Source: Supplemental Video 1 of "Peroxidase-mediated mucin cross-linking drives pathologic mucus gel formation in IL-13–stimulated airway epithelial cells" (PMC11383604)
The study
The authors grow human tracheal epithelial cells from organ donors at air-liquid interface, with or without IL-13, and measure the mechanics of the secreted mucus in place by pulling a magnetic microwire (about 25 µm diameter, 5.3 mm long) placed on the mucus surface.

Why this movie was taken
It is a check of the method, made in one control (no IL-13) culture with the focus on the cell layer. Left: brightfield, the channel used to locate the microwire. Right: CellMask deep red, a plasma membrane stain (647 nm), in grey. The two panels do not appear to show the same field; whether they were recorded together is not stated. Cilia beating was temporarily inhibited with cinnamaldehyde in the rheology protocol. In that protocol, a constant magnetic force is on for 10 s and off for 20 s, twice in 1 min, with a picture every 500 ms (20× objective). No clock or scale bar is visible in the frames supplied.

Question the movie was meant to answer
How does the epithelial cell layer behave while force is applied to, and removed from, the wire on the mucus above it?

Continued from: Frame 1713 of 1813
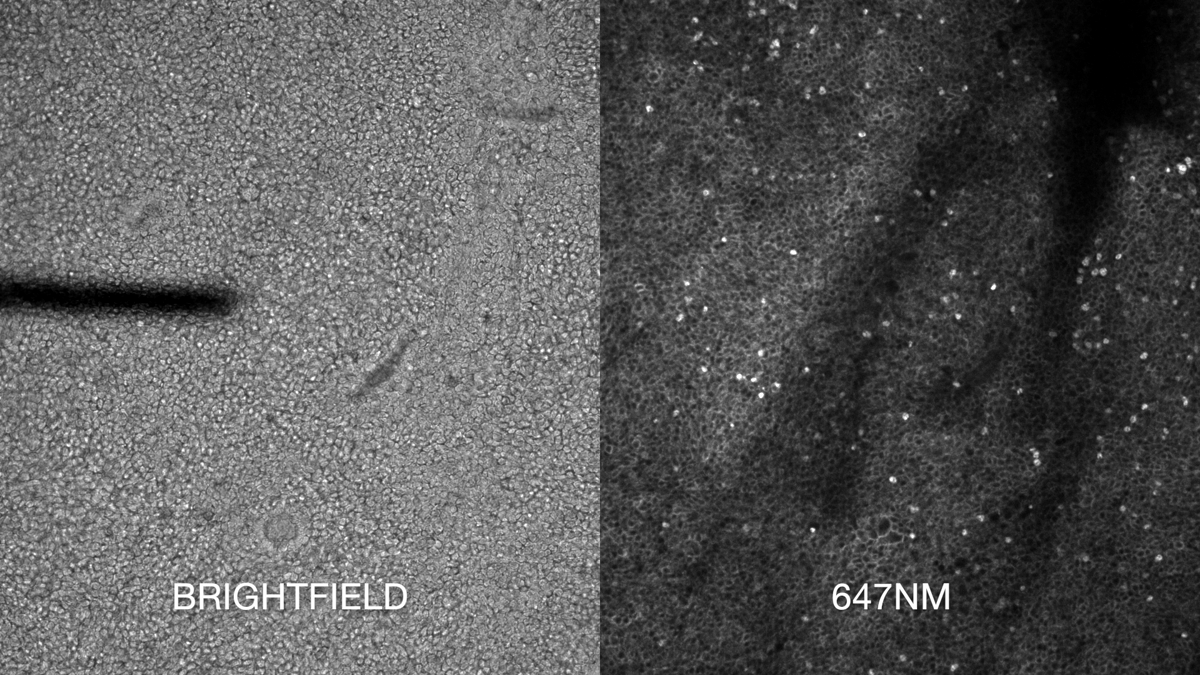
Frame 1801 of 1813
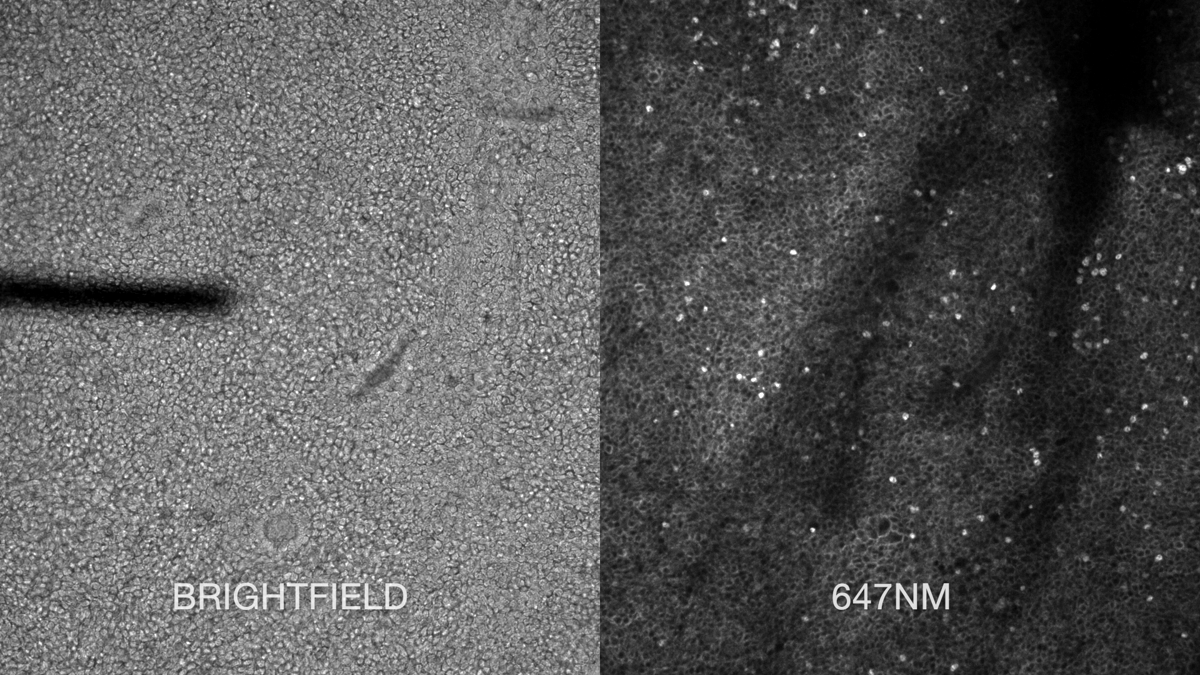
The mucus gel is still slowly recovering from its second stretch. The wire slips back about 4 µm, roughly 3 µm along its axis and 2 µm sideways, over about 3 s, whereas about 5 µm took only about 1 s just before. This slowing makes the tail of the fast recoil an unlikely explanation and supports delayed recovery: stretched mucins probably keep pulling the wire back while entanglements rearrange and fluid drag holds them up. The wire is now about 3 µm from where the second pull began, much the same shortfall as at this delay after the first release, so the two recoveries match. The movie ends before the wire settles, so permanent strain from this pull stays unresolved.

The epithelium finishes where it began. Cells beside the tip, the distant round landmark and the CellMask-stained membranes, including those beneath the wire, keep their positions through both load and release cycles. In this control culture, the wire's motion therefore reports mainly mucus, with little visible contribution from tissue. Cell strain below about 0.1 µm, or shear in layers above the focal plane, could still go unseen.

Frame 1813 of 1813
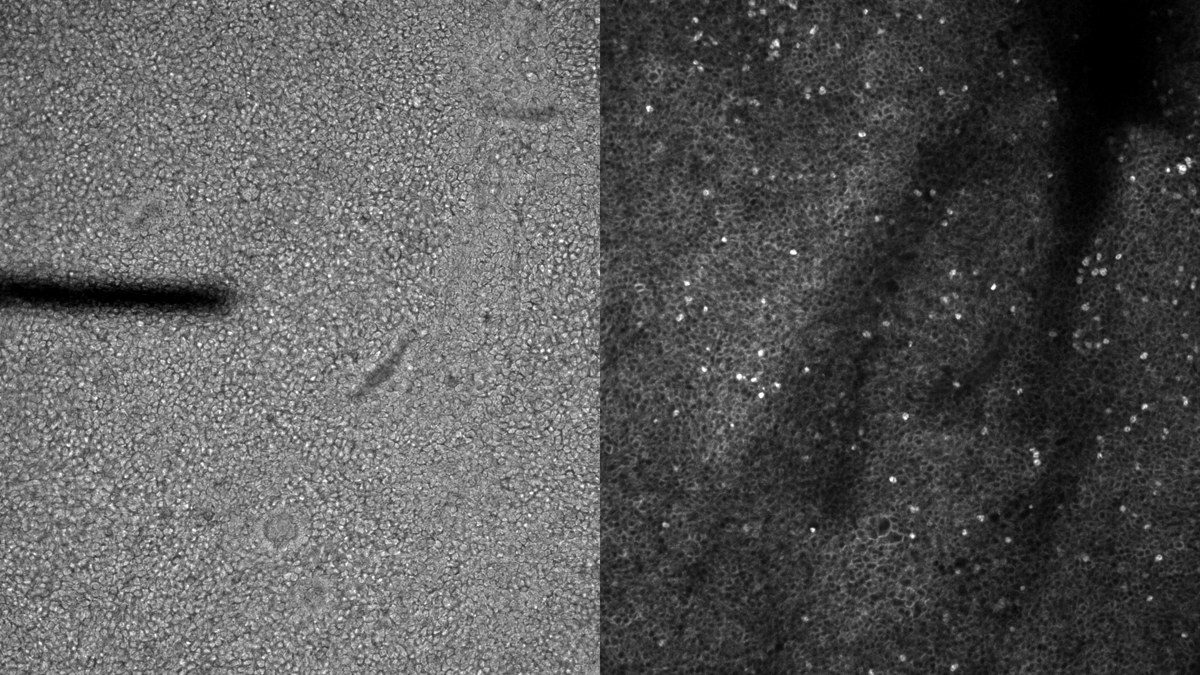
The mucus gel and epithelium show no visible change: the wire tip stays over the same cells, and the brightfield outlines and CellMask-stained membranes keep their positions. The fading labels uncover only more intact, tightly packed cells, including more of the patch of wider ones. At real speed this is about 0.4 s, within one picture interval, so it cannot show whether the gel has stopped recovering; at its last slow rate, any further return would be too small to see.

The movie therefore ends with a sheet that did not visibly move with the mucus through two pulls and releases. That conclusion is for a control culture. In other work, IL-13 raises MUC5AC, which can stay tethered to secretory cells, so a gel anchored that way might pass more force to the epithelium. This movie does not test that.

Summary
A mucin gel lies over a confluent airway epithelium whose cells are joined by junctions and anchored to a support; the wire loads this gel from above. The picture changes about every 15 frames, which at one picture per 500 ms makes the movie about 1 min long. Distances use the wire's 25 µm width as ruler. The gel rested until about 16 s. It then stretched by about 29 µm within one picture interval (frames 469–481), and crept at a falling rate to about 36 µm. At about 26 s it sprang back about 70% of the way (769–781) and recovered slowly, to within about 1 µm of its start by frame 1365. The cycle repeated with load at about 46 s and recoil at about 56 s, reaching the same total. The 10 s and 30 s spacing matches the magnet protocol, although no frame marks force on or off. A fast step, slowing creep, fast recoil and delayed recovery indicate a viscoelastic, mainly solid-like gel. Probably the mucin network stores most of the strain while rearrangement and fluid drag slow the rest. Through both cycles, the epithelium did not visibly move.

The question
The epithelial layer stays in place when force is applied and removed, while the wire above it moves. Brightfield cell outlines hold position at both loadings (469–481, 1365–1381) and both releases (769–781, 1665–1681), and after seconds of load (769, 1637). CellMask gives the same answer for the same sheet: its membranes match the brightfield cells position for position, so it shows the cells hidden under the wire, and these do not move with it to within about 0.1 µm. Both panels share one very slow common drift of about 0.2 µm, unrelated to the pulses, so they were probably recorded together. The wire's motion therefore reports mainly deformation or slip above the focused cells. Smaller strain, vertical movement and bending of the cell apices or cilia remain untested.

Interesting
1. The gel nearly returns, but slowly. The tip is about 3 µm from its start at frame 901 and only about 1 µm at 1365, still moving back; at the same delay after the second release it is again about 3 µm short. Most of the early offset is therefore unfinished recovery, and any permanent flow, broken links or slip is at most about 3% of the first stretch. Another control culture in this study (Supplemental Video 2) kept creeping through its pulse and still lay about 30% short of full return 20 s after release, so this solid-like behaviour need not hold for every control.

2. Faint brightfield shading changes with each pull over cells that stay still, up to about 200 µm from the wire, creeping and recovering with it. It is absent before loading and in CellMask. Probably the surrounding mucus or its surface moves and bends the light, which would mean the gel itself is strained widely; ciliary bending is possible. I am sure of the change, but less of its cause. Beads in the mucus would test it. The wire's sideways motion fits a pivot of about 0.3° about its middle.

3. One CellMask patch contains cells with wider apices, and the round brightfield landmark, about 28 µm across, lies over several of them, so it is not one large cell. It could be a dome, a cyst or a repaired site. Scattered brightly stained cells, some in clusters, also stay in place and may be dying or extruding. Their meaning is a guess. Z-stacks with ZO-1, MUC5B, acetylated tubulin and KRT5 staining, and caspase-3 with viability dyes, would test both.

